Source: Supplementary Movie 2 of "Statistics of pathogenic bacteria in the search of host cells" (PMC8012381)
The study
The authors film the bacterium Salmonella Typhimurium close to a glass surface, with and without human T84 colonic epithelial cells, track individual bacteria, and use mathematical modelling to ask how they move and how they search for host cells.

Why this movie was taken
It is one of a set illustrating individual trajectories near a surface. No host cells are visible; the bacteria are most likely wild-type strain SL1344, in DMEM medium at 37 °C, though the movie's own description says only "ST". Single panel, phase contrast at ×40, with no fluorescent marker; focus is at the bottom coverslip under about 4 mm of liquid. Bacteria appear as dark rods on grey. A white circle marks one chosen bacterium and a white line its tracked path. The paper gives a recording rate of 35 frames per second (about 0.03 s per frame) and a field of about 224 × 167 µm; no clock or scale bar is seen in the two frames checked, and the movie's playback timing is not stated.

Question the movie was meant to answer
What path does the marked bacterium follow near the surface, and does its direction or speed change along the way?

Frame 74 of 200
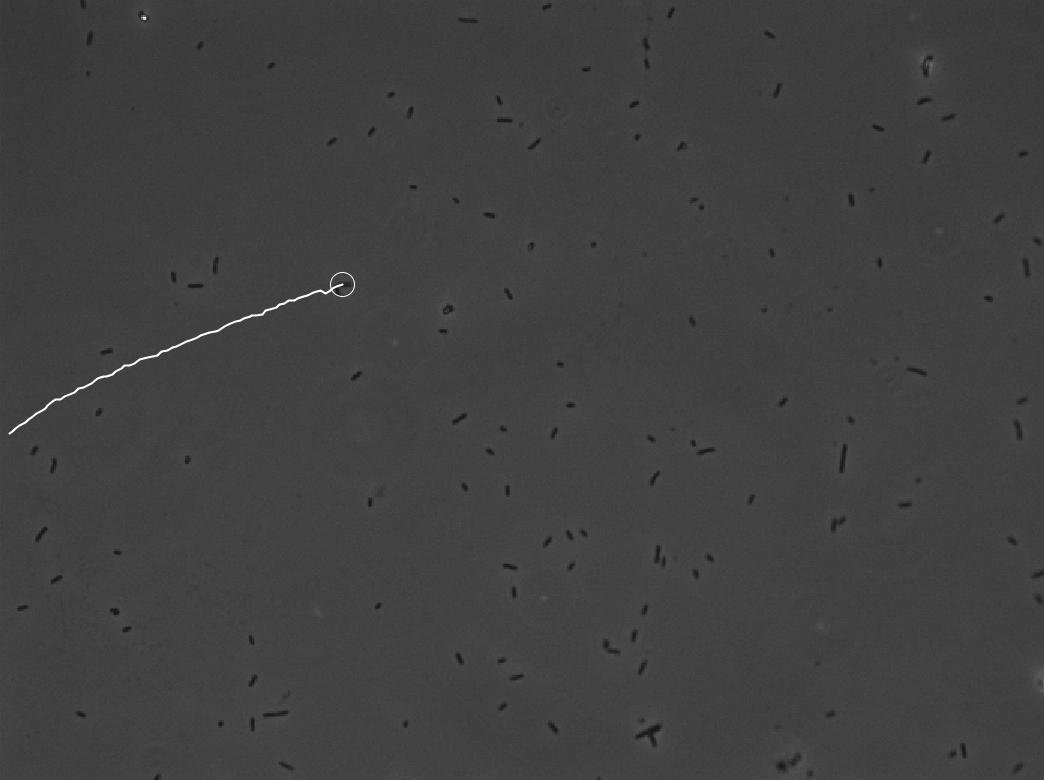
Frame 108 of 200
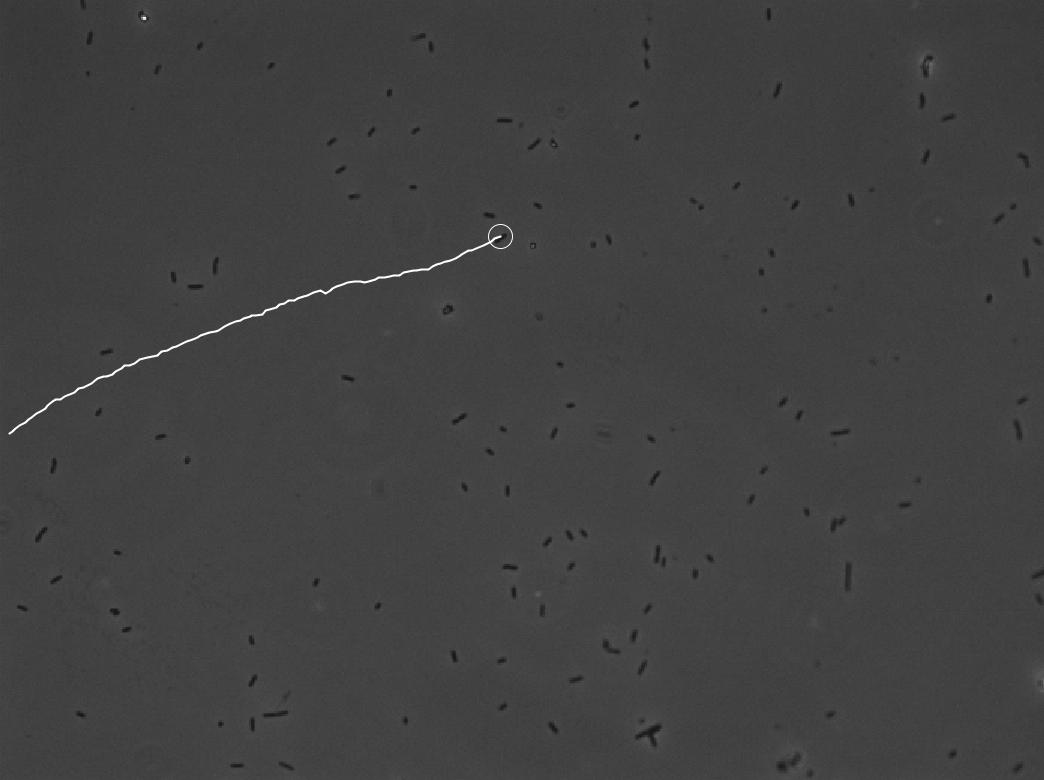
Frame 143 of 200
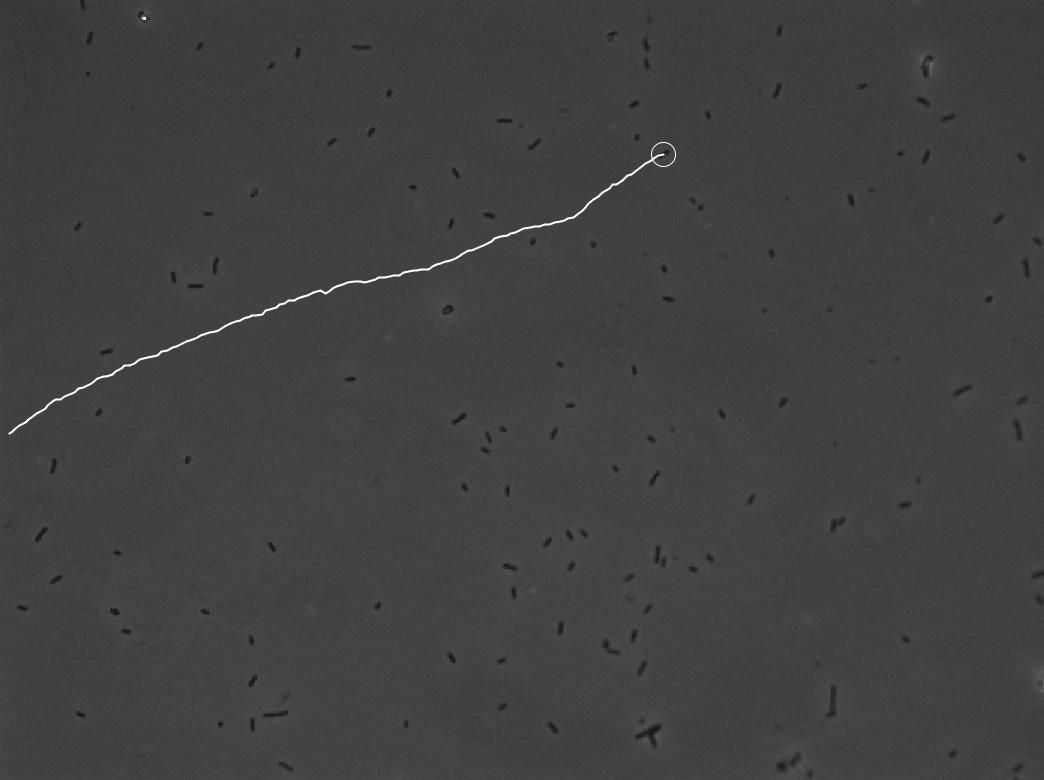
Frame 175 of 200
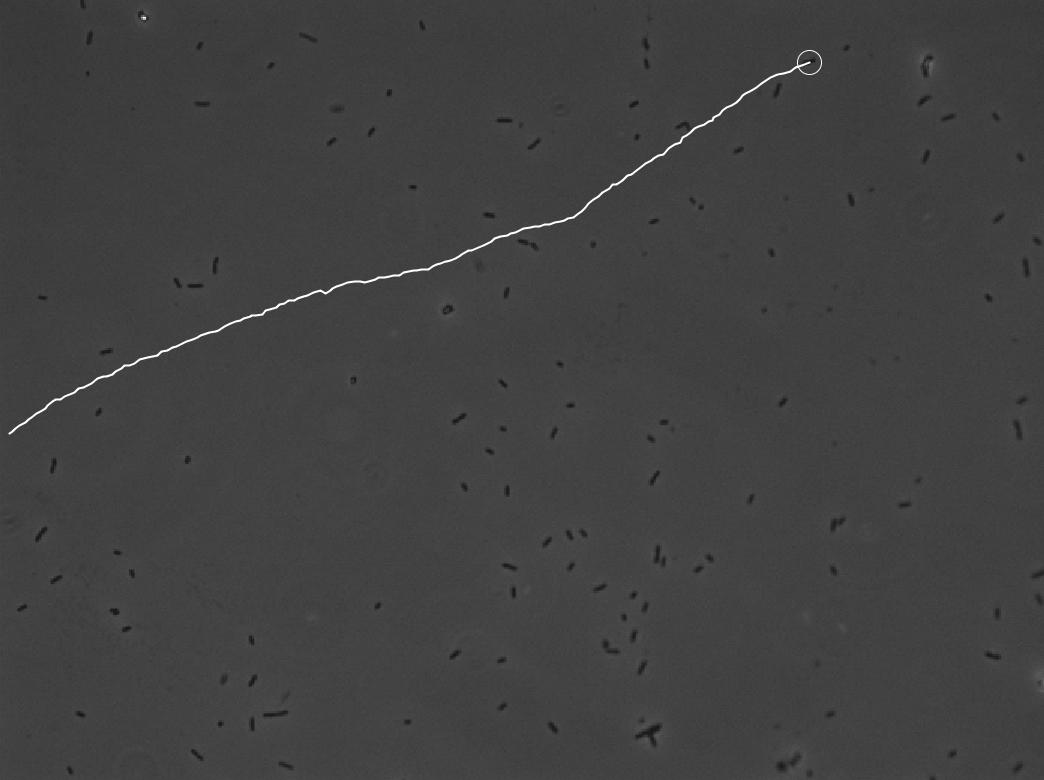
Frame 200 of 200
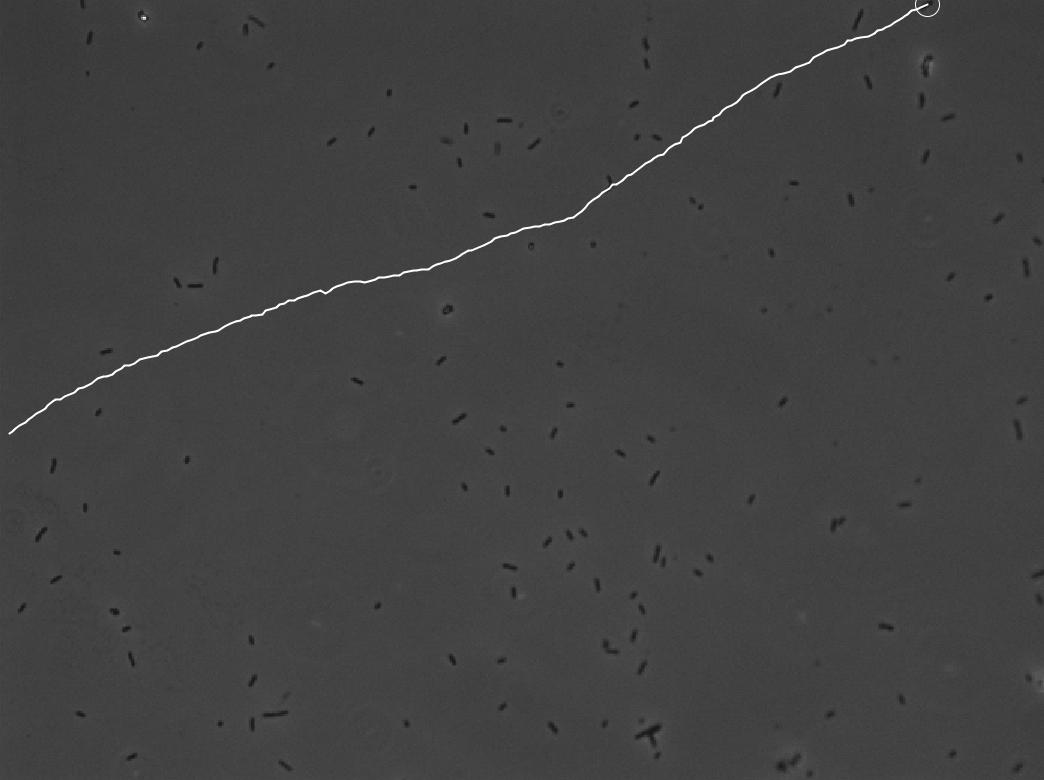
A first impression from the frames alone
A bent doublet appears to retrace almost the same loop after about 3 s. Seen: a V-shaped body goes down, left and up on a clockwise arc in frames 63-120. A V-shaped body then re-enters in frames 165-200 on nearly the same arc. By eye, its position at frames 182, 194 and 200 lies within about 2-3 µm of its position about 108 frames earlier (frames 74, 86 and 91). Inference: if this is one cell, it closes an orbit of about 16 µm radius roughly every 3.1 s with little drift of the centre. That would mean very few reorientations and confinement to one small patch. This is the opposite search strategy to the marked cell on the same glass. The fixed bend between the two halves may add a steady turning torque to wall drag, which a straight doublet would lack. The notes record one near-full loop but not the return.

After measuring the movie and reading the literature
A bent bacterial pair swims in tight circles
One V-shaped Salmonella pair swam 1.3 turns of a circle about 16 µm in radius, at about 3 s per lap, while 18 tracked stretches of straight cells of similar or larger area hardly turned; whether the bend is the cause is untested.

What cannot be tested comes first. There is one bent doublet, it completes 1.29 turns before the film ends, its flagella are not visible, and no wall model was run. A repeating orbit and the cause of the circle are therefore not shown.

The return itself is real. A V-shaped Salmonella pair comes into focus at about frames 40-57 and was linked through frame 199; it stays a V through the top of the field. It swims clockwise on screen with a radius of 15.8 µm and comes round after about 106 frames, 3.0 s. The laps are close but not a retrace: the second runs 2-4.5 µm off, crosses the first near frames 182-188, then parts.

Closed circling is ordinary. The source paper shows it in Fig. 1a, Movies 1 and 4 and Supplementary Fig. 2. Straight rods in Movies 2 and 3 also close their circles, so coming back to the same place is not special to the V.

The less ordinary part is that a doublet does it. A published study found that Salmonella doublets swim straighter than singlets (PMC9325389). Straight cells here agree: of 18 segments with length over 3.6 µm and area at least 4.5 µm2, 17 turn at 0.33 per second or less and one at 0.59. The V, area 4.8 µm2, turns at 1.9, first of 43 segments in its movie. Against giving the bend the credit, two slightly smaller straight rods with large wobble turn at 1.13 and 1.14, and a short rod in Movie 3 turns faster, at 2.27. Movie 3 is probably the same field, so it is not an independent repeat.

The first reader's steady steering torque is disfavoured. Seen along its heading, the bend opens to opposite sides in 39 and 53 frames and changes side in 55 of 91 steps. The body rolls, so a fixed rudder would mostly average out; a small bias is possible, and 35 frames per second is too slow to measure the roll.

An alternative is that a rolling, folded body is short and wide to the wall and so behaves like the short, fast-turning cells of the paper's Fig. 3c. This is inference. The V's wobble, 44 degrees, is high, and wobble and turning rise together over 86 segments (rho 0.41), but not significantly in Movie 3 alone (p 0.09) or in 21 long segments (p 0.22).

What is left as new is one bent doublet that breaks the straight-doublet rule. Filming many bent and straight doublets at over 200 frames per second with labelled flagella would decide.

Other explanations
1) Two V cells: against, continuous track and crops; <2%. 2) Bend as constant steering torque, the first reader's idea: for, tight steady circle; against, side changes in 55 of 91 steps; ~10%. 3) Bend incidental, a cell from the fast tail: for, short straight rods at 1.3-1.5 /s in Movie 2 and 2.27 /s in Movie 3, and |Omega| near 3 in the paper's Fig. 3c; against, 17 of 18 large straight segments at or below 0.33; ~40%. 4) Wobble (tilted thrust, uneven flagella) sets the turning and the bend only adds to it: for, two straight wobblers at 1.13-1.14 /s and rho 0.41; against, not significant in Movie 3 or in long cells alone; ~30%, overlapping the main reading. 5) Drift, flow or debris trap: against, stuck cells stay put and neighbours cross the patch; <2%.

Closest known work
PMC9325389 (opened by word search; Ek et al. 2022) is nearest: Salmonella doublets swim markedly straighter than singlets atop glass and cell layers. Same: species, surface, doublets; straight long cells here agree (median Omega 0.02 for 10 long segments v 0.51 for short, Movie 2). Differs, and left as new: one bent doublet that circles tightly; no bent or kinked doublet was hit in that paper. PMC8012381 (source, opened): circling, Omega spread, aspect-ratio trend; no bent body found. Not opened, abstract or opening lines only: PMC3406100 (near-surface swimming of Salmonella), PMC4438609 (E. coli circle curvature and wall slip), PMC13554207 (curved Vibrio in hydrogel), PMC6356978 (two flagella near a wall, theory).

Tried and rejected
Identity swap (rejected). Constant rudder (disfavoured). Duplicate frames (none). Second bent cell: the elongated fast circlers at (391,35) frame 50 in Movie 2 and (606,149) frame 4 in Movie 3 are straight rods with large wobble. Retracing as special to the V: rejected, since straight rods in Movie 3 make closed and overlapping laps and one in Movie 2 closes about one lap; their tracks miss 0-2 frames with stable area. Turning totals of tracks with slow or stuck stretches were inflated by noise, so Omega was recomputed on moving segments. Wobble-turning link: positive pooled, not significant in Movie 3 or in long cells. Shape in Movie 1: not usable. The number of laps beyond 1.29 cannot be tested, because the movie ends.

